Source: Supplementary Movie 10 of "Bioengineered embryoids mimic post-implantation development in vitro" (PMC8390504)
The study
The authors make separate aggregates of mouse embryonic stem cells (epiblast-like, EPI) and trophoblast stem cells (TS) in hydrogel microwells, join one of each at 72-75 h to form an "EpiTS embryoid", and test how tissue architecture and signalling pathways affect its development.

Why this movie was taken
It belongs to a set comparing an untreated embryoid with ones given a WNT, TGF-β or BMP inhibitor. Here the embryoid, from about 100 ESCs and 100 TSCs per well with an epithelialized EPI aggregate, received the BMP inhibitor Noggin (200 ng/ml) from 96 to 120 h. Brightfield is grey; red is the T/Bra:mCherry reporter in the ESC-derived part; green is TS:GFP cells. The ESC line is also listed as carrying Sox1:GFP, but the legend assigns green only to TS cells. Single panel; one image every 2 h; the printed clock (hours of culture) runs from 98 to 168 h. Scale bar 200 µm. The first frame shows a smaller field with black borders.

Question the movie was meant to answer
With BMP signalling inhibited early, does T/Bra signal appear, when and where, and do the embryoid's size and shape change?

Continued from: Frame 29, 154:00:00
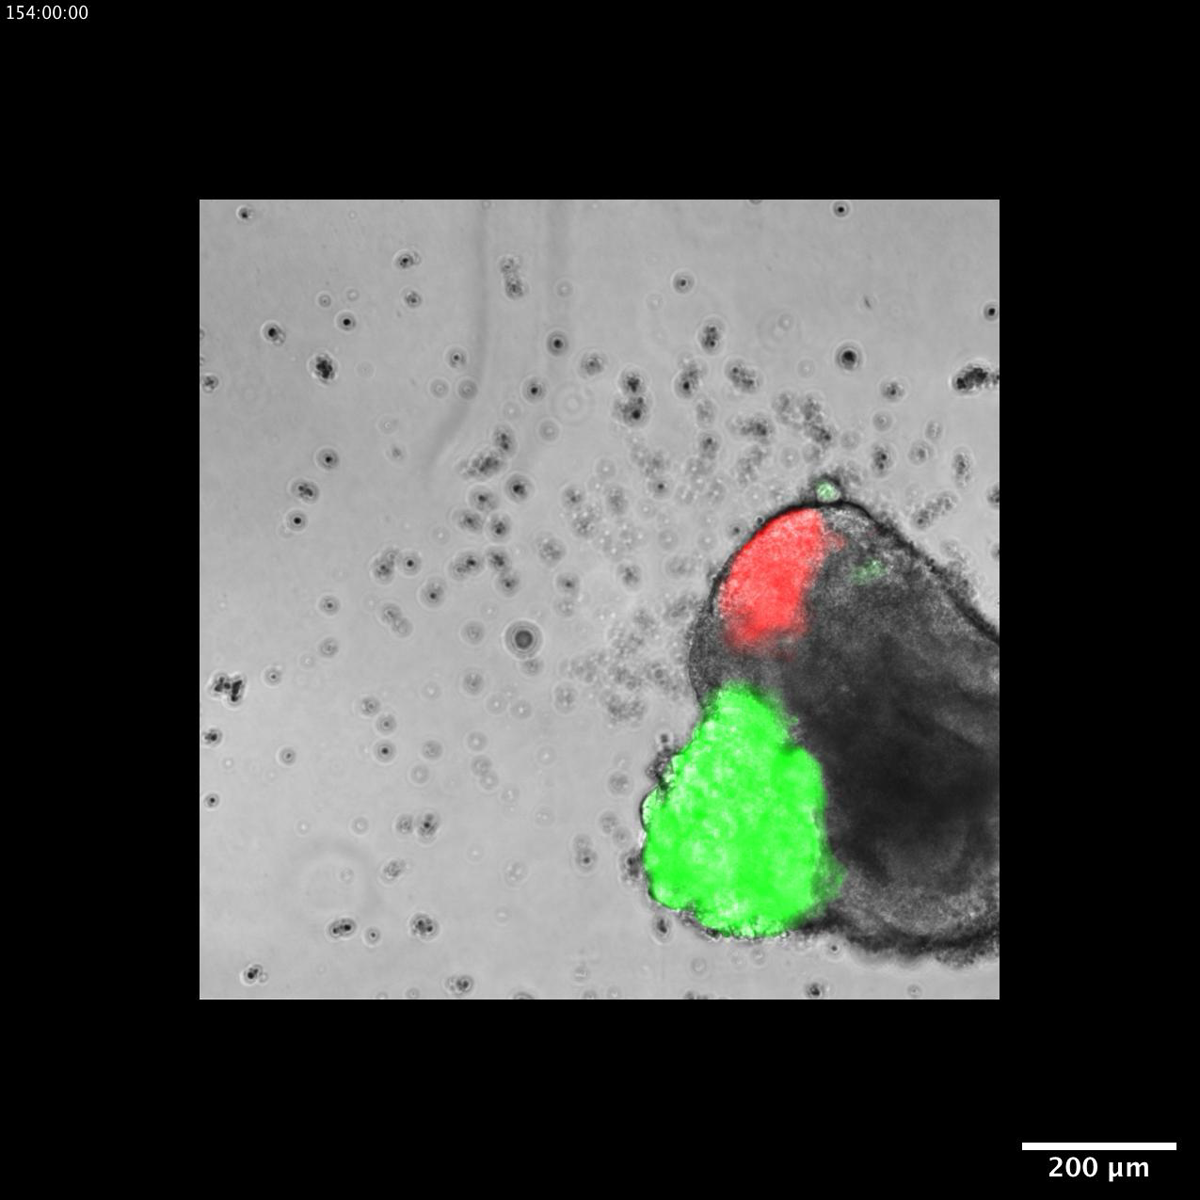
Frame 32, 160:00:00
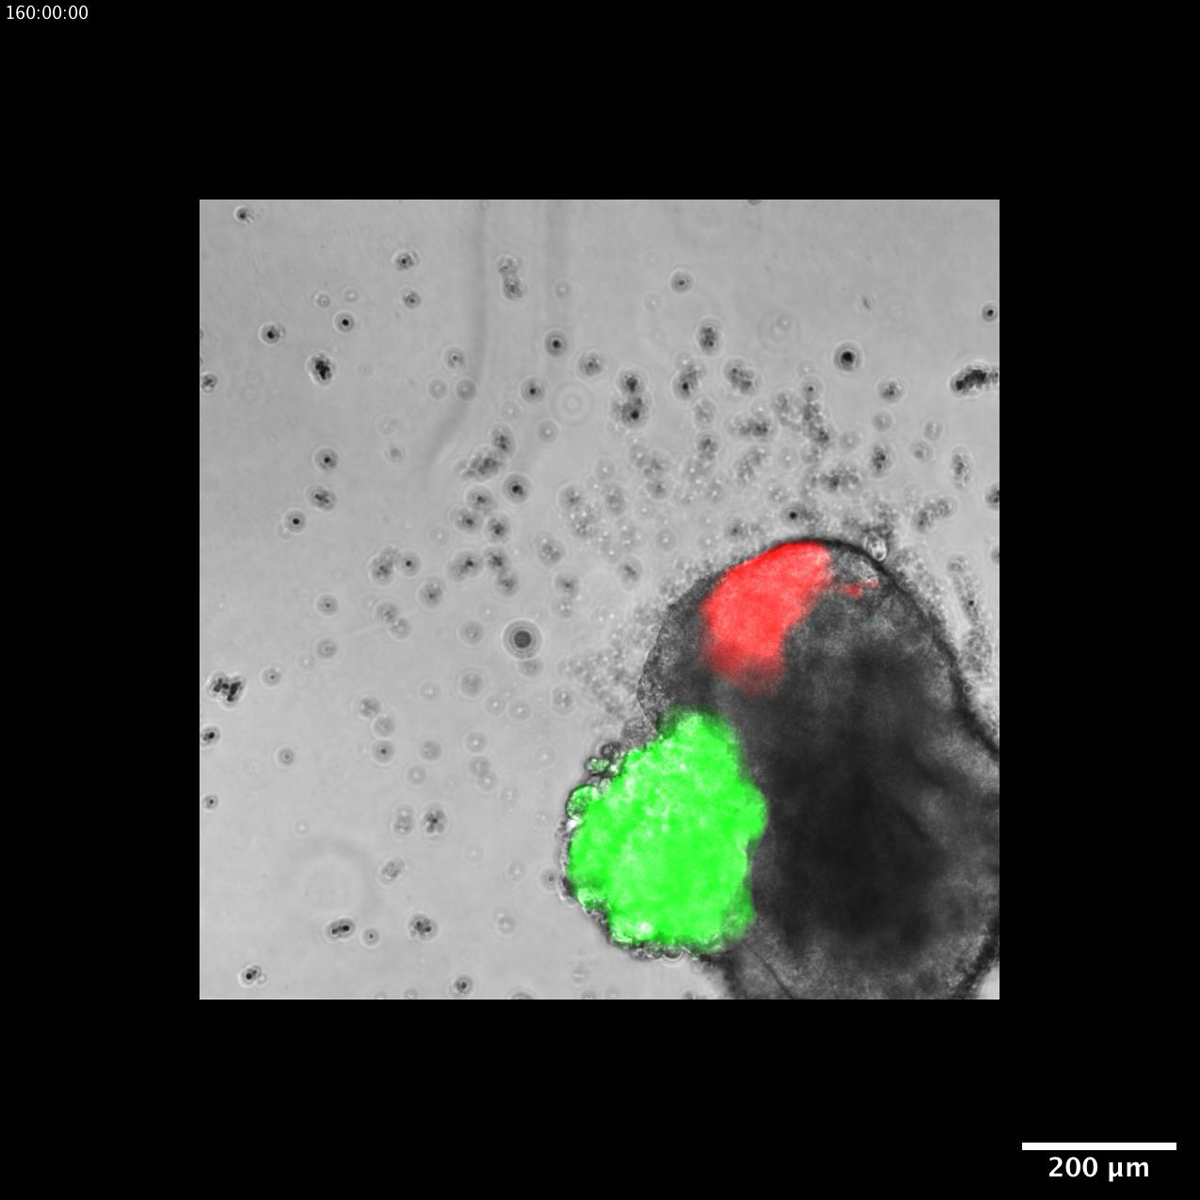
The EPI tissue goes on enlarging its one main T/Bra domain, which now measures about 235 by 140 µm including its spur and covers some 20% more projected area than at 154 h. The rise is steady from frame to frame and T/Bra:mCherry also brightens, so growth of the T/Bra population, recruitment and reporter accumulation probably all contribute; turning alone is a less likely cause.

Some T/Bra-positive material also lies beyond the main patch. Next to the small distal spur seen at 154 h, a separate speck appears by 158 h and becomes a short string of specks at 160 h, up to about 60 µm beyond the domain edge. Cells may be leaving the domain, as in streak-like EMT, or neighbours may be switching T/Bra on. Sampling every 2 h cannot separate these, and mCherry-containing debris remains possible.

T/Bra-negative EPI tissue bulges between the domain and the flank toward TS, probably through local growth, although the embryoid is also turning. The gap next to TS persists at about 45 µm.

The attached cell on the distal wall loses detectable GFP by 156 h, consistent with dying, and the inner GFP patch nearly vanishes. TS size is steady, with rounded cells loosening from its surface.

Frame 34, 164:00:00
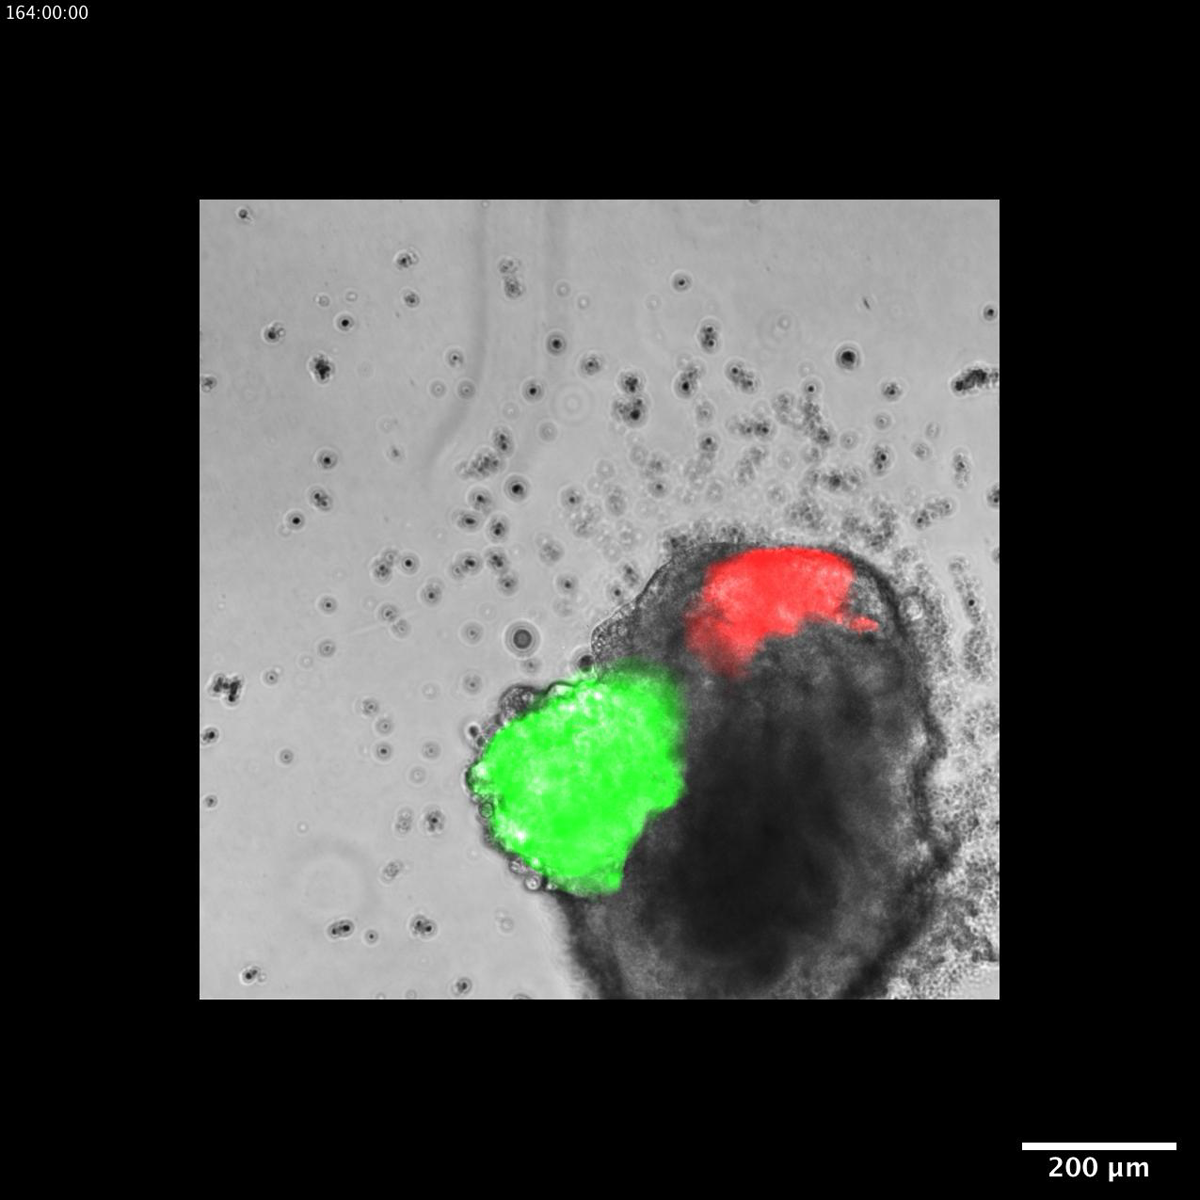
The EPI tissue is still enlarging its T/Bra domain, and the distal T/Bra-positive specks now form a short spur attached to it. The separate string seen at 160 h is more compact by 162 h, and its tip reaches only about 30-45 µm past the main edge at 164 h. This weakens my suggestion that cells were leaving: edge cells accumulating mCherry to fill the gap, or rotation bringing them into line, fit better. With the spur, the T/Bra:mCherry patch is about 255 by 150 µm, some 13% larger in projected area than at 160 h and about half as large again as at 148 h. Division and recruitment probably both continue, though turning makes the exact rate uncertain. T/Bra-negative EPI, about 45 µm wide, still separates it from TS.

The embryoid turns by roughly 20-25° and shifts sideways, exposing the EPI flank opposite TS. That wall looks continuous but unevenly indented, with a dense bed of unlabelled shed cells alongside, suggesting prolonged cell loss there. The EPI extends at least 590 µm from the T/Bra end before leaving the field; turning prevents measuring new growth.

The inner GFP patch is no longer detectable, so sustained Sox1:GFP expression there is unlikely. TS size is steady.

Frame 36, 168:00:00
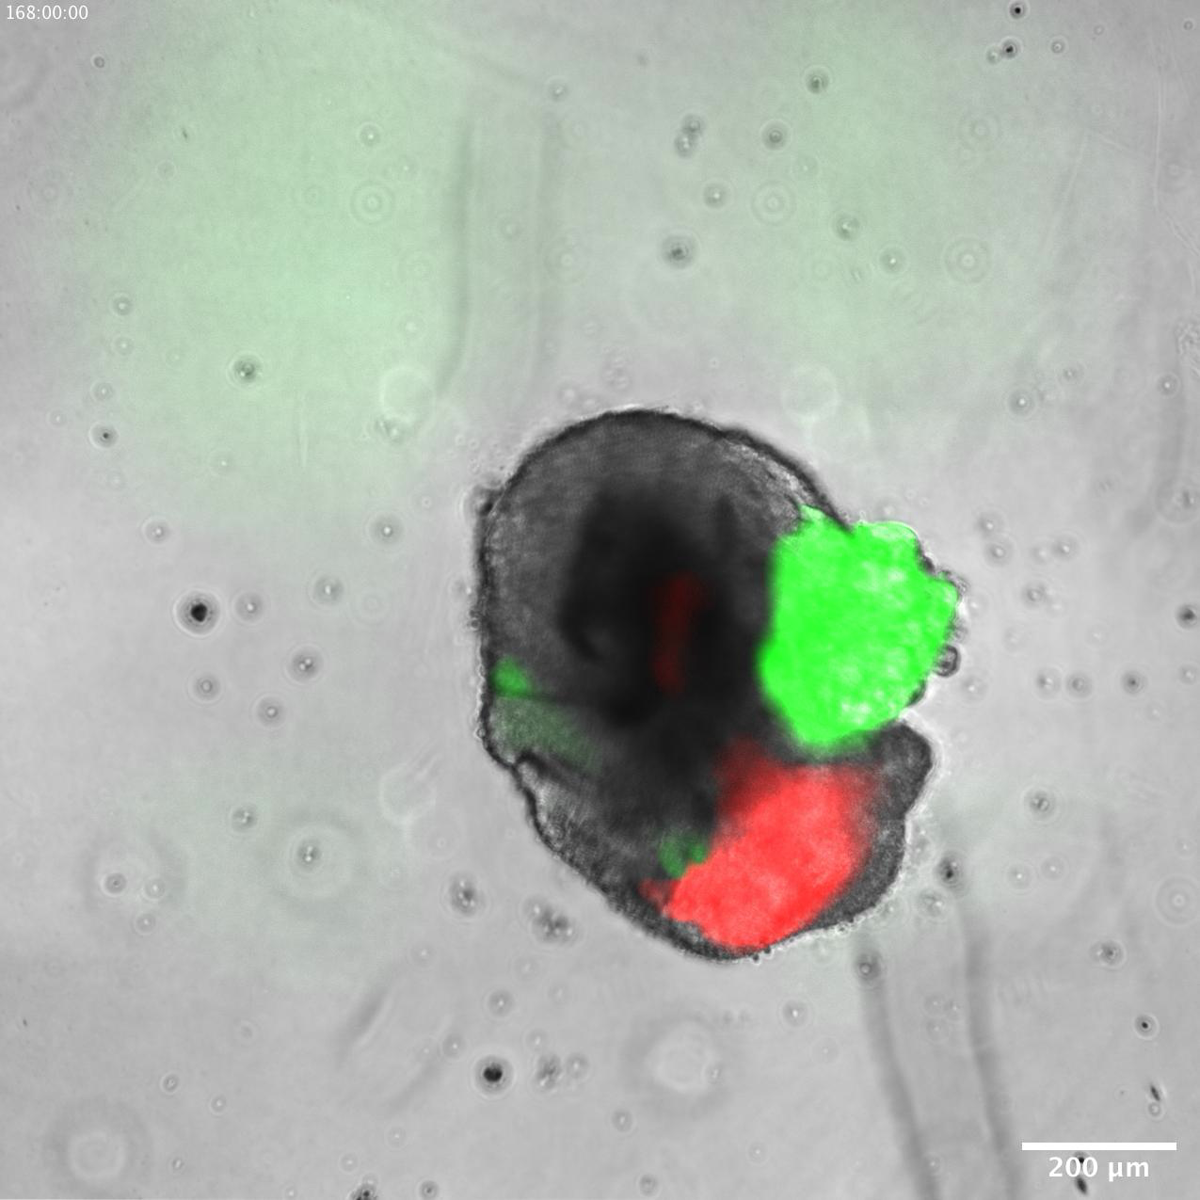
The EPI tissue ends the movie elongated and still polarised, with its main T/Bra domain at one end. It is now fully in view, about 730 by 440 µm against roughly 500 µm long at 142 h, so the EPI kept growing while its T/Bra domain grew too. TS stays near 300 by 250 µm. If this embryoid received early Noggin, that did not permanently prevent T/Bra or elongation, though only an untreated embryoid could show a delay.

Between 166 and 168 h the embryoid turns about half a circle and loses its shed cells, probably through handling. The T/Bra:mCherry domain now looks about 300 by 200 µm, some 1.8 times its projected area at 166 h, and comes within about 20 µm of TS; so abrupt a change comes mostly from the new view. A faint, separate mCherry streak in the dense core may be internal T/Bra cells or autofluorescent dying material.

GFP reappears beside T/Bra and on the flank opposite TS, near a wall fold. Early neural-like Sox1:GFP cells or stray TS cells are possible, but background GFP is also raised here, as it was at 144 h, so the diffuse part is weak evidence.

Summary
The embryoid joins an epiblast-like (EPI) epithelium to a trophoblast (TS) aggregate. In the mouse embryo, extraembryonic BMP4 promotes epiblast WNT signalling, which with Nodal induces T/Bra; Noggin blocks BMP outside the cell. During the scheduled 96-120 h exposure, the tissues stayed joined along a sharp interface, the EPI widened modestly and shed cells, and T/Bra:mCherry was undetectable. It appeared as a speck at 130 h and a clear patch at 132 h, on one EPI flank a short way from TS. The patch expanded quickly to 144 h, paused until about 148 h, then grew steadily by about two thirds in projected area to 166 h, probably through division, recruitment and reporter accumulation. The EPI also kept growing, to about 730 µm long by 168 h, while TS stayed roughly constant in size. T/Bra remained mainly in one end domain, so the EPI broke symmetry and stayed polarised. Transient distal specks and a late internal streak do not establish cell migration.

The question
T/Bra does appear: absent at 98-128 h, faint at 130 h, distinct at 132 h, and confined mainly to one EPI end at 144-168 h. The embryoid changes from a compact two-lobed pair (about 470 µm at 98 h, 490 µm at 120 h) to a large, elongated EPI with a laterally attached TS lobe (168 h). What this says about BMP is uncertain for a basic reason: all 36 frames are identical to those filed for the Dkk1 (Supplementary Movie 8) and LeftyA (Movie 9) conditions, so the files cannot show which inhibitor this embryoid received.

The untreated embryoid of Movie 7 shows faint internal T/Bra from about 122 h, and its main domain is about twice as large at 148 h (38 against 17 thousand µm²) and nearly three times at 164 h (73 against 27 thousand µm²). It elongates comparably. Another untreated epithelialized embryoid (Movie 5) already has T/Bra beside TS at 123 h. Later onset and a smaller domain here fit early inhibition, but this is one embryoid, onset came about 10 h after scheduled washout, and imaging brightness changed at 122 h. In gastruloids without trophoblast, BMP inhibition leaves T/Bra polarisation intact (PMC5702072), so BMP need not be essential. Rotation and cropping at 148-166 h limit growth measurements.

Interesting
First, T/Bra starts away from the interface, and most EPI cells touching TS stay negative; the gap, about 30-50 µm from 148 to 166 h, narrows at 168 h in a new view. Local competence or inhibitors may shape the response. Confidence is high for the offset until 166 h, low for the cause. 3D imaging of pSMAD1, WNT and Nodal reporters could test it.

Second, the EPI lengthens roughly along the interface, leaving TS on its flank, while T/Bra occupies only one end, so much of the growth lies in T/Bra-negative tissue. Confidence is moderate because of turning. The faint core streak at 168 h may matter here: in the longer copy of this recording (Movie 8) it joins the T/Bra domain by 176-186 h, so T/Bra tissue reaching inward is more likely than debris. Light-sheet tracking, EdU and T/Bra-mutant ESCs could separate the contributions.

Third, small GFP patches recur in the EPI, beside T/Bra at 144 and 168 h and on the far flank at 168 h, when GFP background is raised. In the longer copy a small flank spot outlasts that haze while the diffuse part disappears. They could be Sox1-positive neural-like cells or stray TS cells. Confidence in identity is low. SOX1 and TS-marker staining, or differently coloured TS cells, would decide.

